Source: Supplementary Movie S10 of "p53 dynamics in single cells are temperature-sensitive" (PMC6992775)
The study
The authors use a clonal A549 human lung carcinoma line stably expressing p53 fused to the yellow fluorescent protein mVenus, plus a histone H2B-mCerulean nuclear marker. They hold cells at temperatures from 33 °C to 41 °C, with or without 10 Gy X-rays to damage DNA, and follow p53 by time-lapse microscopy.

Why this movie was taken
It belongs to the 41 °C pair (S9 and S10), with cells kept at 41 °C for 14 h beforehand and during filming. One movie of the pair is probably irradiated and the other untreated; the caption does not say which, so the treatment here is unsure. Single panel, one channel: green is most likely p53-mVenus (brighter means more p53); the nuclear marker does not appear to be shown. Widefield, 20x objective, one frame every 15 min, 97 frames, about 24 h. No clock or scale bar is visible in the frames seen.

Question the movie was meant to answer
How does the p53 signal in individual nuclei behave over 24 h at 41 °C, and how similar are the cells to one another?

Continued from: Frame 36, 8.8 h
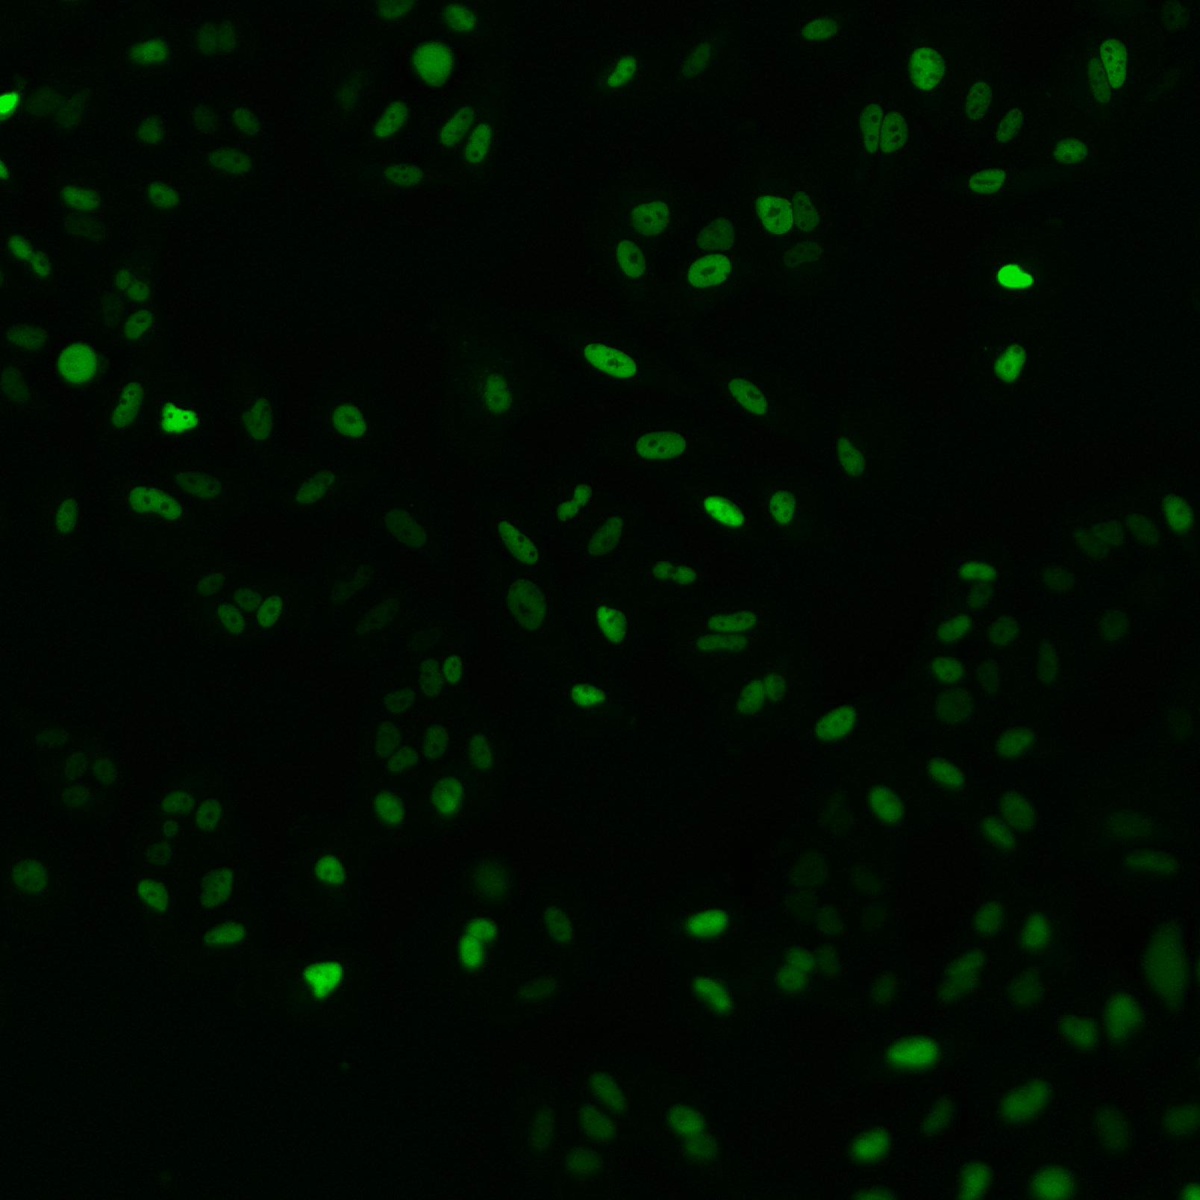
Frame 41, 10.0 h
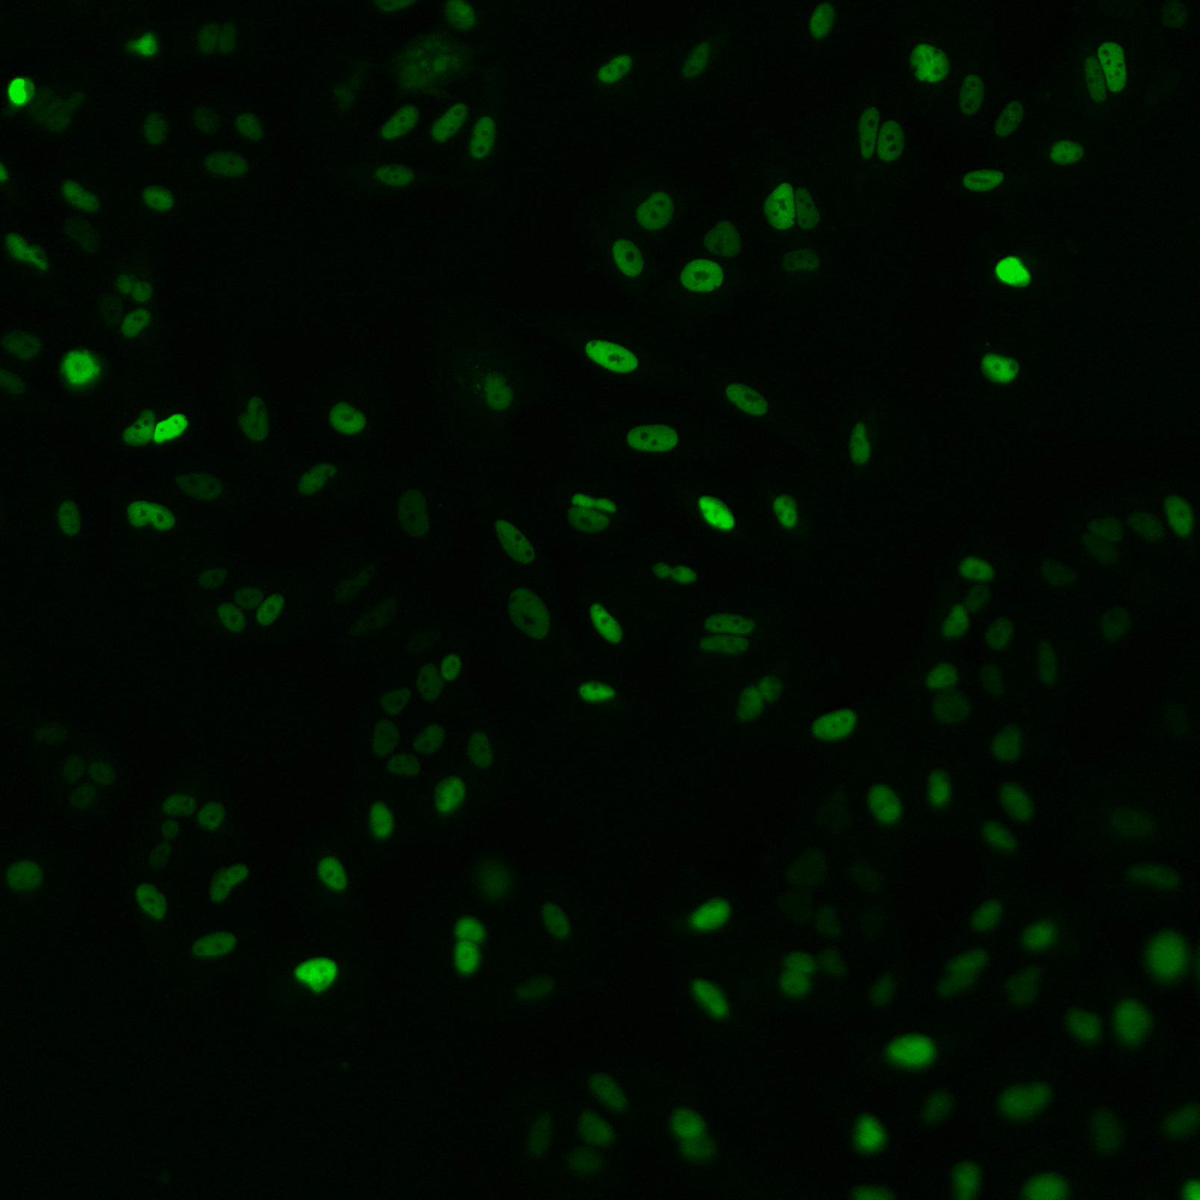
One mitotic cell has now left mitosis without visibly dividing, so raised p53 is ending up in a cell that is probably tetraploid. The upper rounded cell distorts at 9.0 h and has flattened by 9.2 h, about 3 h after envelope breakdown. By 10.0 h p53-mVenus is gathering into an irregular, patchy central region within a broad, faint cytoplasm, with no separate daughters. This best fits mitotic slippage or failed cytokinesis, with envelopes re-forming around scattered chromosomes and p53 being re-imported; the DNA marker would be needed to confirm it. Spreading probably explains much of the dimming.

The left-hand cell stays round for nearly 3 h, then at 10.0 h shows an irregular bright core within a hazy rim, either starting to exit or to die. The lower-right cell has rounded up, strengthening the case for mitosis.

Elsewhere, p53 stays near its plateau, with ranks largely kept. The bright lobed nucleus in the left-hand group becomes a smooth oval without dimming, so its shape changed while its p53 persisted.

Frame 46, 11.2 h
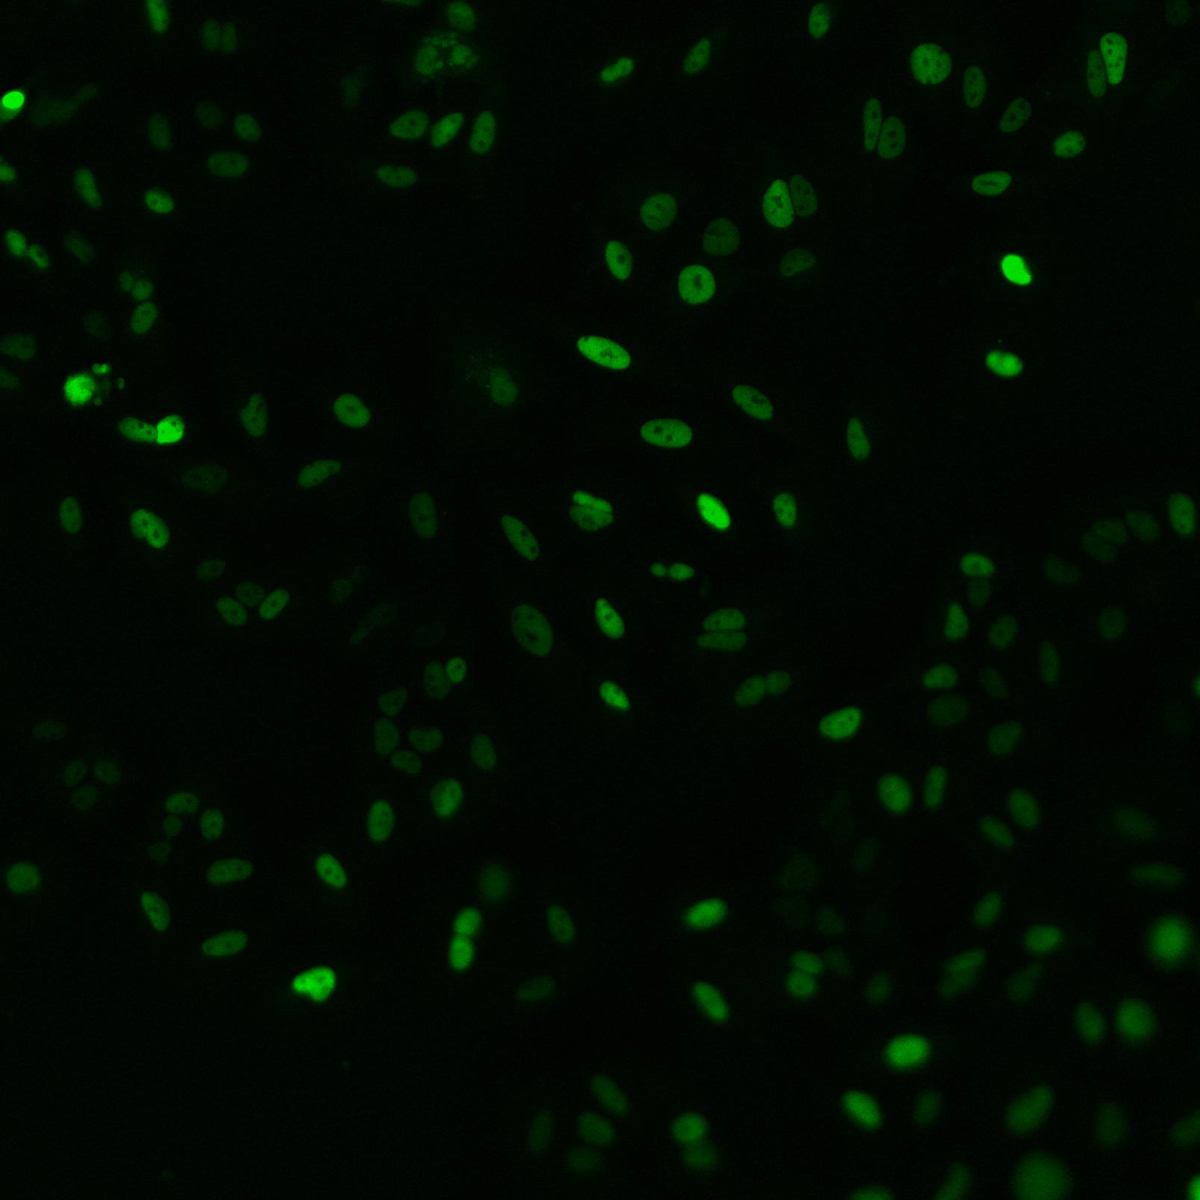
The two delayed mitotic cells have now taken different routes: one survived with abnormal nuclei, the other is dying. The left-hand cell bulges into blebs all around by 10.2 h, churns until 10.8 h, then contracts to a bright core while separate fragments lie beside it at 11.0 and 11.2 h. This sequence fits apoptosis, with caspase-driven cortical contraction pushing out blebs and packaging the cell into bodies. It began about 3 h after envelope breakdown, probably directly from mitosis. The trigger could be prolonged arrest, p53 or unrepaired damage; the death itself does not show that p53 caused it.

In the upper cell, p53-mVenus now concentrates in several rounded compartments and small spots within one spread cell. Re-import into multiple nuclei and micronuclei strengthens the case for slippage or failed cytokinesis. Near the lower edge another bright nucleus abruptly releases its signal into a broad outline at 10.5 h and the cell then rounds up, a further mitotic entry.

Elsewhere a slow, shared decline of p53 is beginning: far more nuclei soften than brighten, and the typical level is now about 15% below its crest. Destruction is starting to exceed synthesis, or bleaching is showing. The cell beside the open gap stays brightest among its neighbours.

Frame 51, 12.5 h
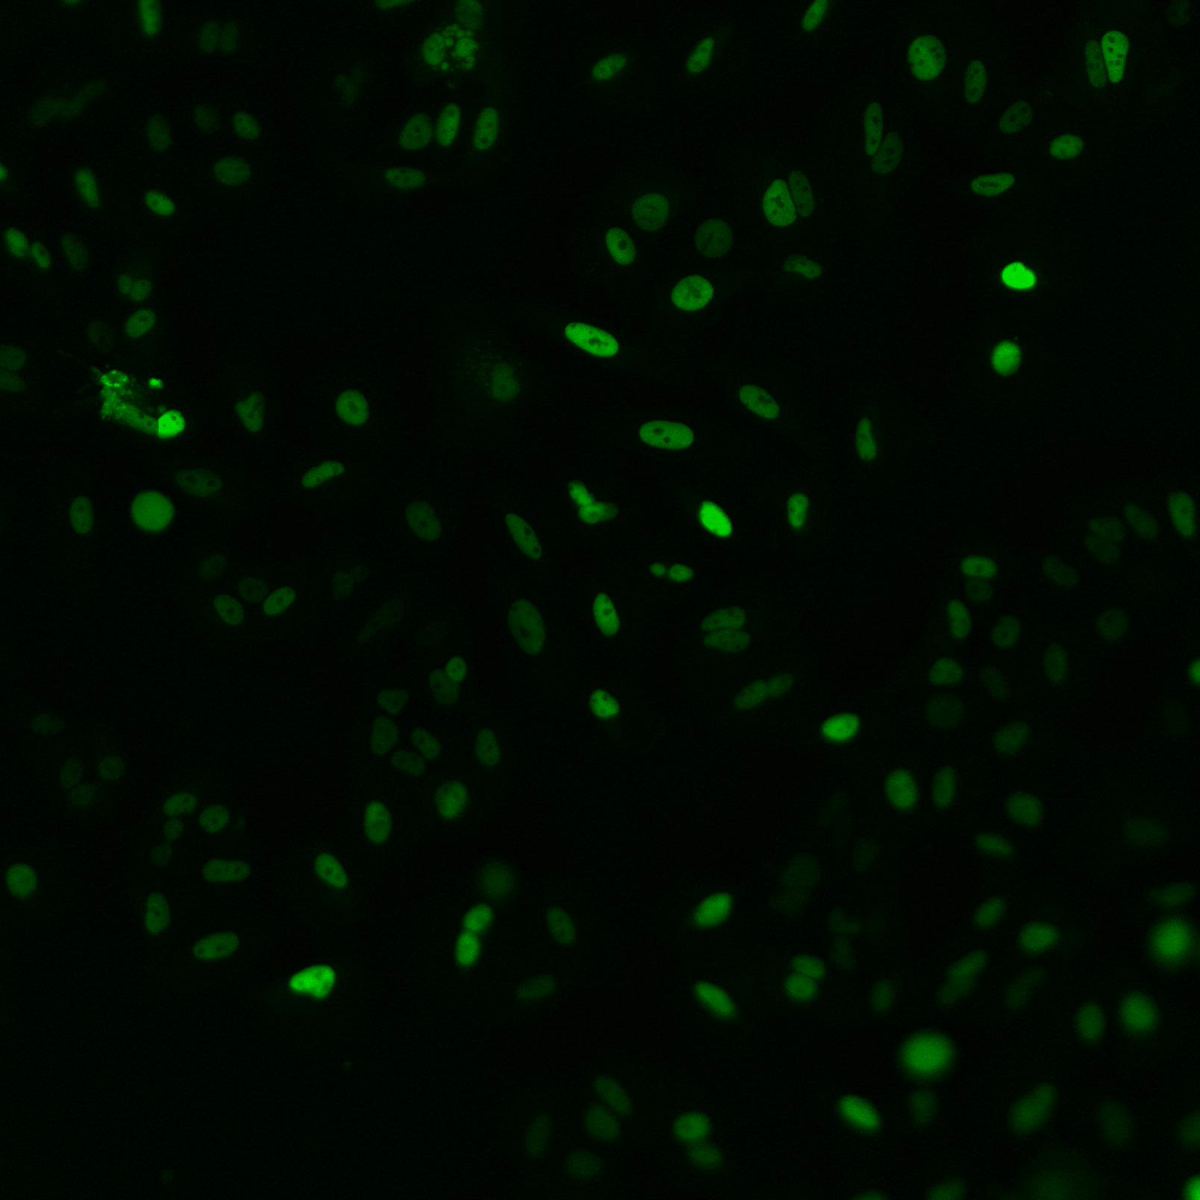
More cells are leaving G2 despite raised p53, so any checkpoint here is leaky, or some cells never engaged it. In the left-hand group, a bright nucleus with clear nucleolar gaps at 11.5 h has released its p53-mVenus into an enlarged cell outline by 11.8 h, and the cell is round by 12.2 h, as envelope breakdown and mitotic rounding would produce. The initial dimming mainly reflects dilution into a larger volume. A lower-right cell follows at about 12.2 h, though blur hides its nucleus.

The round mitotic cell near the lower edge becomes broad and faint by 11.8 h, only a little over 1 h after its envelope probably broke down at 10.5 h. It has spread on leaving mitosis without a long arrest, but no two clear daughters appear and its nuclei cannot be resolved.

The apoptotic cell's core breaks up into fragments that spread over its neighbour, supporting the earlier reading of death. The abnormal upper cell keeps p53 in several compartments, so its multinucleate state persists. Elsewhere the slow shared decline of p53 continues, to about three quarters of the crest, while bright and dim cells largely keep their rank.

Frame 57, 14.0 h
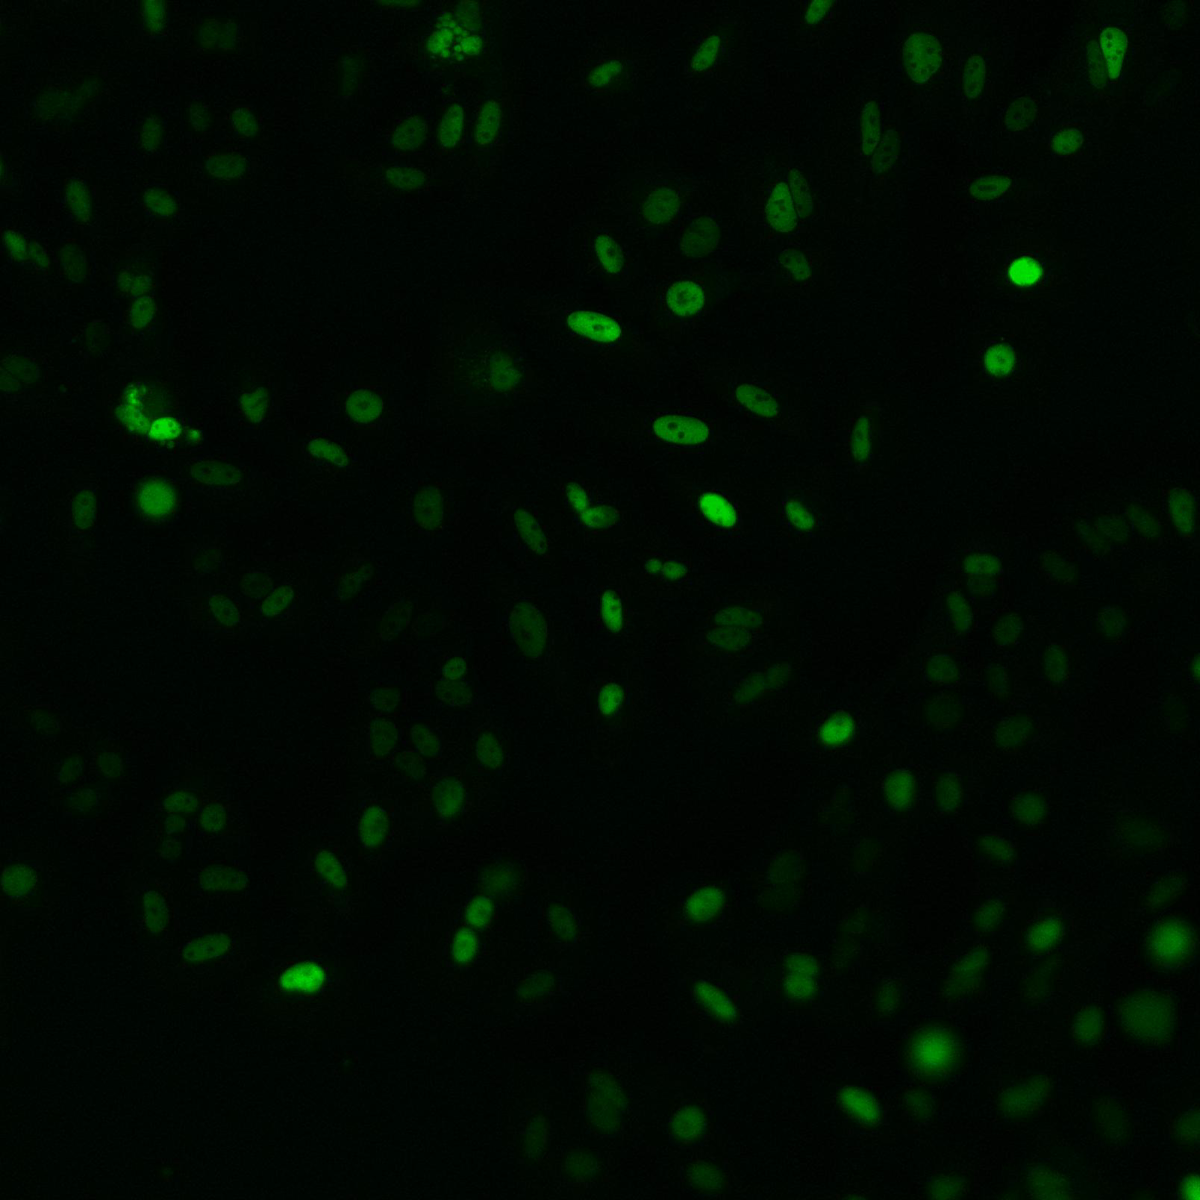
The population is now slowly losing p53: by 14 h the typical nucleus holds about two thirds of its crest level, and most nuclei, bright and dim alike, have softened since 12.5 h. The decline takes many hours, far slower than the downstroke of a normal p53 pulse, so it fits weak or delayed recovery of Mdm2-driven turnover; bleaching may contribute. A few nuclei resist it. The very bright cell beside the open gap loses its nuclear indentation and rounds up with its signal still high, so its shape changed while its p53 remained.

The latest left-hand mitotic cell is also delayed: it is still a single sphere more than 2 h after envelope breakdown, its signal gathering into a brighter middle. With the two earlier delayed cells, this makes a recurrent spindle problem more likely, though heat and DNA damage remain indistinguishable. Toward the lower right, a blurred round signal widens at 13.5 h and is broad and dimmer by 14.0 h. Envelope breakdown would explain it, but the widening is slower than the one-frame release seen elsewhere, so a rounded cell flattening as it leaves mitosis is at least as likely.

The apoptotic debris draws into a tighter clump, possibly because neighbours are beginning to engulf it. The upper abnormal cell still holds p53 in multiple compartments.

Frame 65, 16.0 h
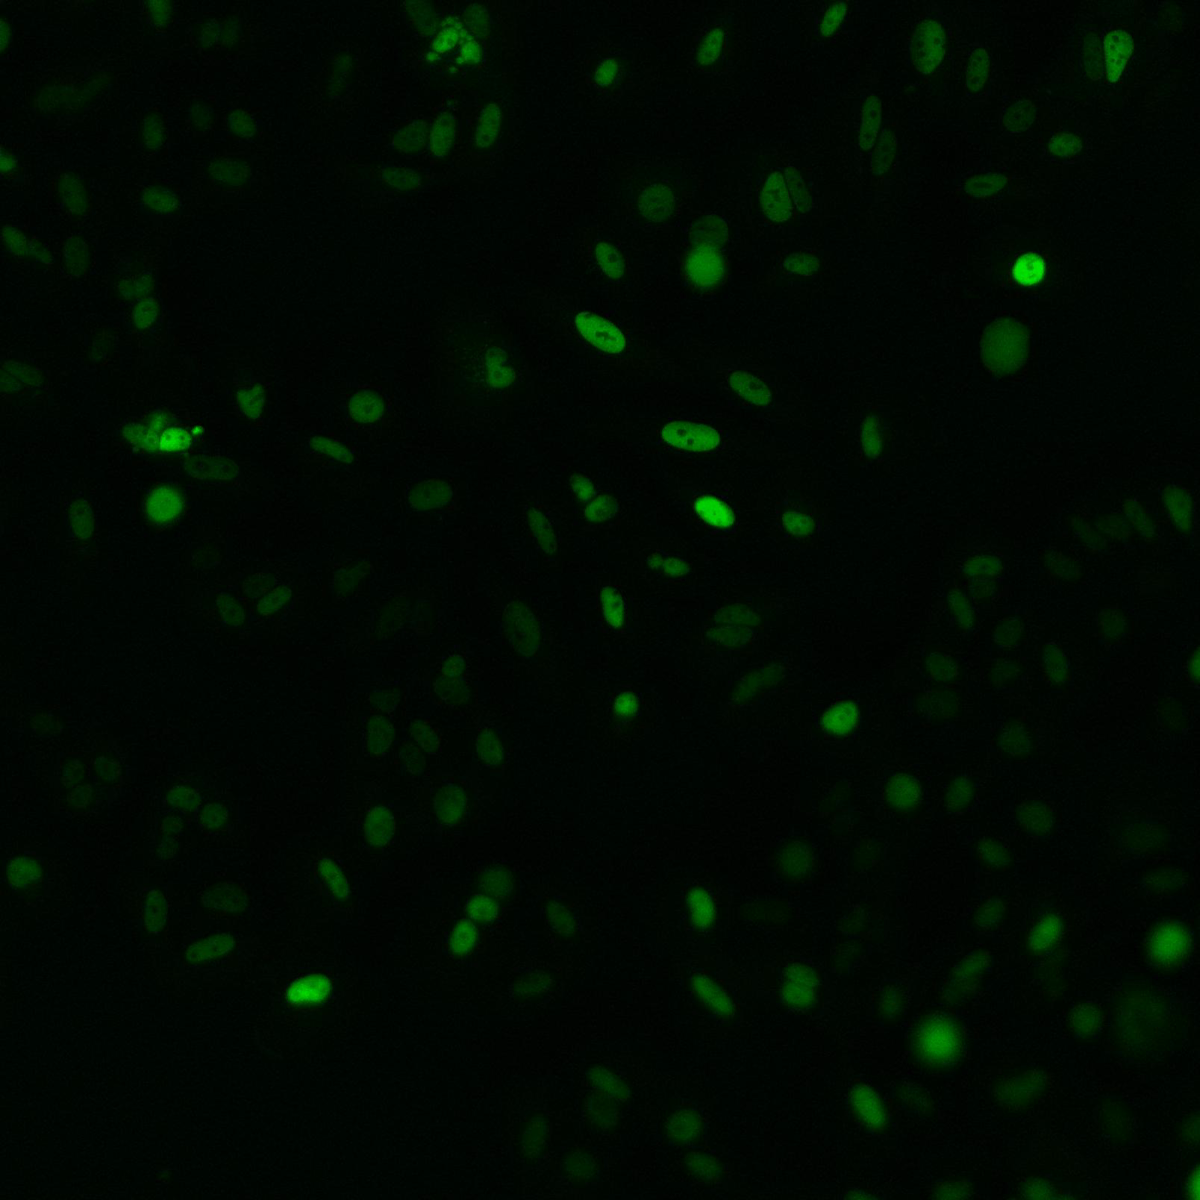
More cells are entering mitosis with raised p53, and the delay keeps recurring. In the central group, a nucleus with clear nucleolar gaps at 14.0 h releases its p53-mVenus into an elongated cell outline by 14.2 h. That cell is round by 14.8 h and still undivided at 16.0 h. The dimmer partner of the very bright cell beside the open gap stays compact through 15.2 h, then becomes broad and faint by 15.8 h, probably after envelope breakdown. Its bright partner still holds p53 in an intact nucleus.

The left-hand mitotic cell remains a single sphere after more than 4 h, outlasting both earlier arrests. A persistent spindle-checkpoint signal would explain this, though its cause remains unseen.

The broad lower-right cell spreads and fades further without rounding up, and by 16.0 h its signal is gathering faintly into a curved central region. This favours exit from mitosis over entry. Elsewhere the slow decline of nuclear p53 goes on in most cells, while bright and dim cells keep their rank; two central oval nuclei stay bright as their neighbours fade.

